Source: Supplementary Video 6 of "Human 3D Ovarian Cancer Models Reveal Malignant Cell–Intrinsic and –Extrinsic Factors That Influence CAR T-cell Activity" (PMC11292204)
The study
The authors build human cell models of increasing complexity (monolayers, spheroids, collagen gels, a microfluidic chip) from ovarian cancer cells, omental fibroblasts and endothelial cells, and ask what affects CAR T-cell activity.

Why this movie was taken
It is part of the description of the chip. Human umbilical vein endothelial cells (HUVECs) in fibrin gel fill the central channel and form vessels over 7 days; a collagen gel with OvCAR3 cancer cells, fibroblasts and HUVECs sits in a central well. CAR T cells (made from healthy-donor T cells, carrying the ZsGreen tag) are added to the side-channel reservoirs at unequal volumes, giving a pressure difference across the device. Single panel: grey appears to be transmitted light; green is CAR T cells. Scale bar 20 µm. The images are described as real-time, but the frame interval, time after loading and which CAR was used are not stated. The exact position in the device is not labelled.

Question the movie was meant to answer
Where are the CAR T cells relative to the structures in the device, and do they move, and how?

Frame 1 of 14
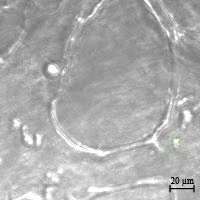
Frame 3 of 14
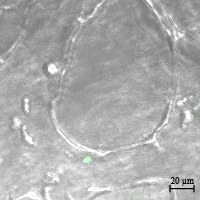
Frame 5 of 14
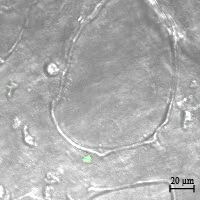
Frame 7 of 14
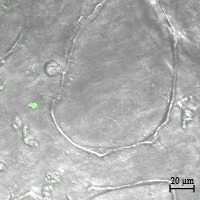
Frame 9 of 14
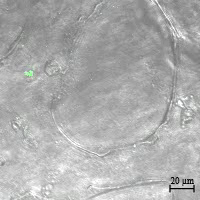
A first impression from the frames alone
A CAR T cell stops from full transport pace and later leaves at full pace, while flow continues past it. Seen: the ZsGreen cell moves about 45 then 30 µm, keeps one position through frames 3, 4 and 5, then moves about 37 and 28 µm. During the hold a small particle runs on by about 39 and 28 µm, so flow did not stop. No slow rolling is resolved before or after, and the released cell repeats the particle's steps over the same stretch. Known: selectins and integrins can hold T cells transiently on activated endothelium. Inference: a catch-and-release event, either a brief bond or a snag on something out of plane, at a site set by wall shape. If common, such holds rather than steady flow would set how long CAR T cells sample the endothelium in this chip. The main caution is that this is one event of unknown duration.

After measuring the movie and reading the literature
One CAR T cell pauses, then drifts on
In one vessel-on-a-chip movie, one of two trackable drifting T cells stops beside a gel island for about two frame intervals while a nearby particle drifts on, then leaves at the particle's pace; the stop is seen, but its cause is untested and a weak contact in slow flow would be enough.

What holds these cells cannot be tested in this movie: there are no beads, blocking antibodies, timestamps or depth. What can be checked is the stop itself, and it is there, in 1 of 2 trackable cells and 1 of 2 objects that passed the site.

One ZsGreen T cell drifts around a gel island. It moves 47.5 and 30.3 µm, stays within 0.5 µm per frame through frames 3-5, then moves 37.7 and 28.7 µm. A small particle ahead of it moves 26.4, 39.5 and 28.3 µm over frames 2-5, so the fluid kept moving. Frames are not duplicated. The hold lasted about two intervals.

Several measurements go against a simple story. On arrival the cell becomes about five times greener and loses its white transmitted look, while a stationary cell keeps its brightness; saturation explains only part. Faint green marks the site one frame early, stronger than the other faint specks near the cell, although no transmitted body is there until frame 3. The first cell is nowhere else in frame 3, so one cell changing depth as it touched a surface is the better reading; replacement by a second cell keeps about 15%. The particle passed without stopping, and the next cell, moving 54.9 µm in its only step, does not reach the site before the movie ends.

For mechanism, two minutes of imaging spread evenly over 14 frames implies about 9 s per interval and 3-5 µm/s. That is inference. Drag would then be a few tenths of a piconewton and settling about as fast as drift, so almost any weak contact would do. Selectin or integrin binding is allowed: VEGF is in the medium and treated chips contain TNFα and IFNγ. But endothelial activation was not shown and no molecule tested. Several bodies in the field never move, so immobile material is ordinary here. Later slowing of the released cell occurs where the particle also slows.

The paper uses the movie to show luminal flow; passages found by keyword do not mention pauses. Figure 7D is another field with advancing cells and Supplementary Figure 8E is static. No other opened movie has flow. The nearest opened paper simulates tumour cells binding briefly at a junction and leaving; reversible tethers and T-cell arrest on stimulated HUVEC are known. What is left as new is one filmed instance with a CAR T cell: a real, ordinary, single event.

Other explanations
1. Specific selectin/integrin catch-and-release (about 0.2, inside the 0.7). For: the medium holds 50 ng/ml VEGF, and chip medium from CAR T-treated devices contains TNFα and IFNγ (Fig. 7H), both able to activate HUVEC (established). Against: endothelial activation was not shown in anything read, the inferred shear is far below the 100 per s of PMC6527389, and no molecule was tested.
2. A second cell replaces the first (about 0.15). For: the frame 2-3 change in green and TL, and the frame 2 green ghost. Against: no TL body at the site in frame 2 (-14.8, as in frame 1), and the first cell is nowhere else in frame 3.
3. The cell drops into a near-stagnant layer or pocket without contact (about 0.12). For: probable depth change. Against: displacement under 0.5 µm per frame and departure at the particle's pace.
4. Frozen or repeated frames (about 0.03). Against: green and TL change across frames 3-5 and other objects move. The ghost alone may be codec leakage: a weak speck (5.9) also appears in frame 7 at the frame 9 position, but at half the strength.
5. Site set by the cusp: cannot tell. 1 of 2 passing objects stopped; the next cell does not reach the site.

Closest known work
Nearest: PMC7928530 (opened), a simulation in which a tumour cell reaches a bifurcation apex, forms a couple of bonds, and all dissociate as it enters the branch. Same: transient hold and release at a wall feature in slow flow. Differs: simulated, tumour cells, red cells present. Left as new: one filmed instance with a CAR T cell in a HUVEC vessel, with no bond shown.
PMC8230032 (opened): review of neutrophil tethers and transient bonds. Same: catch and release. Differs: neutrophils, high shear.
PMC6527389 (opened): human CD4 T cells roll, arrest and crawl on TNF-stimulated HUVEC at 100 per s. Same: T cells on HUVEC under flow. Differs: lasting arrest, activated monolayer.
PMC10651737 (not opened): review of upstream migration after arrest.
PMC11292204 (source): luminal flow only.
Ten searches found no report of transient CAR T holds in such vessels; weak evidence of absence.

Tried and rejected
Frozen frames: rejected. Flow stoppage: rejected by particle tracking. Resident cell before arrival: not excluded; the ghost is the strongest faint speck near the cell, but no TL body is there, while the same measure finds the held cell. Codec pre-echo: mixed; none before the frame 6 position, a weaker speck before the frame 9 position. More holds: none in the other three moving objects, but the second cell gives one step only. 'Full pace after release' holds for two steps; later steps are 7-20 µm, where the particle also slows. 'No slow rolling' cannot be tested at this sampling. Withdrawn from my first report: the statement that no activating stimulus is described; VEGF in the medium and cytokines in Fig. 7H count the other way.

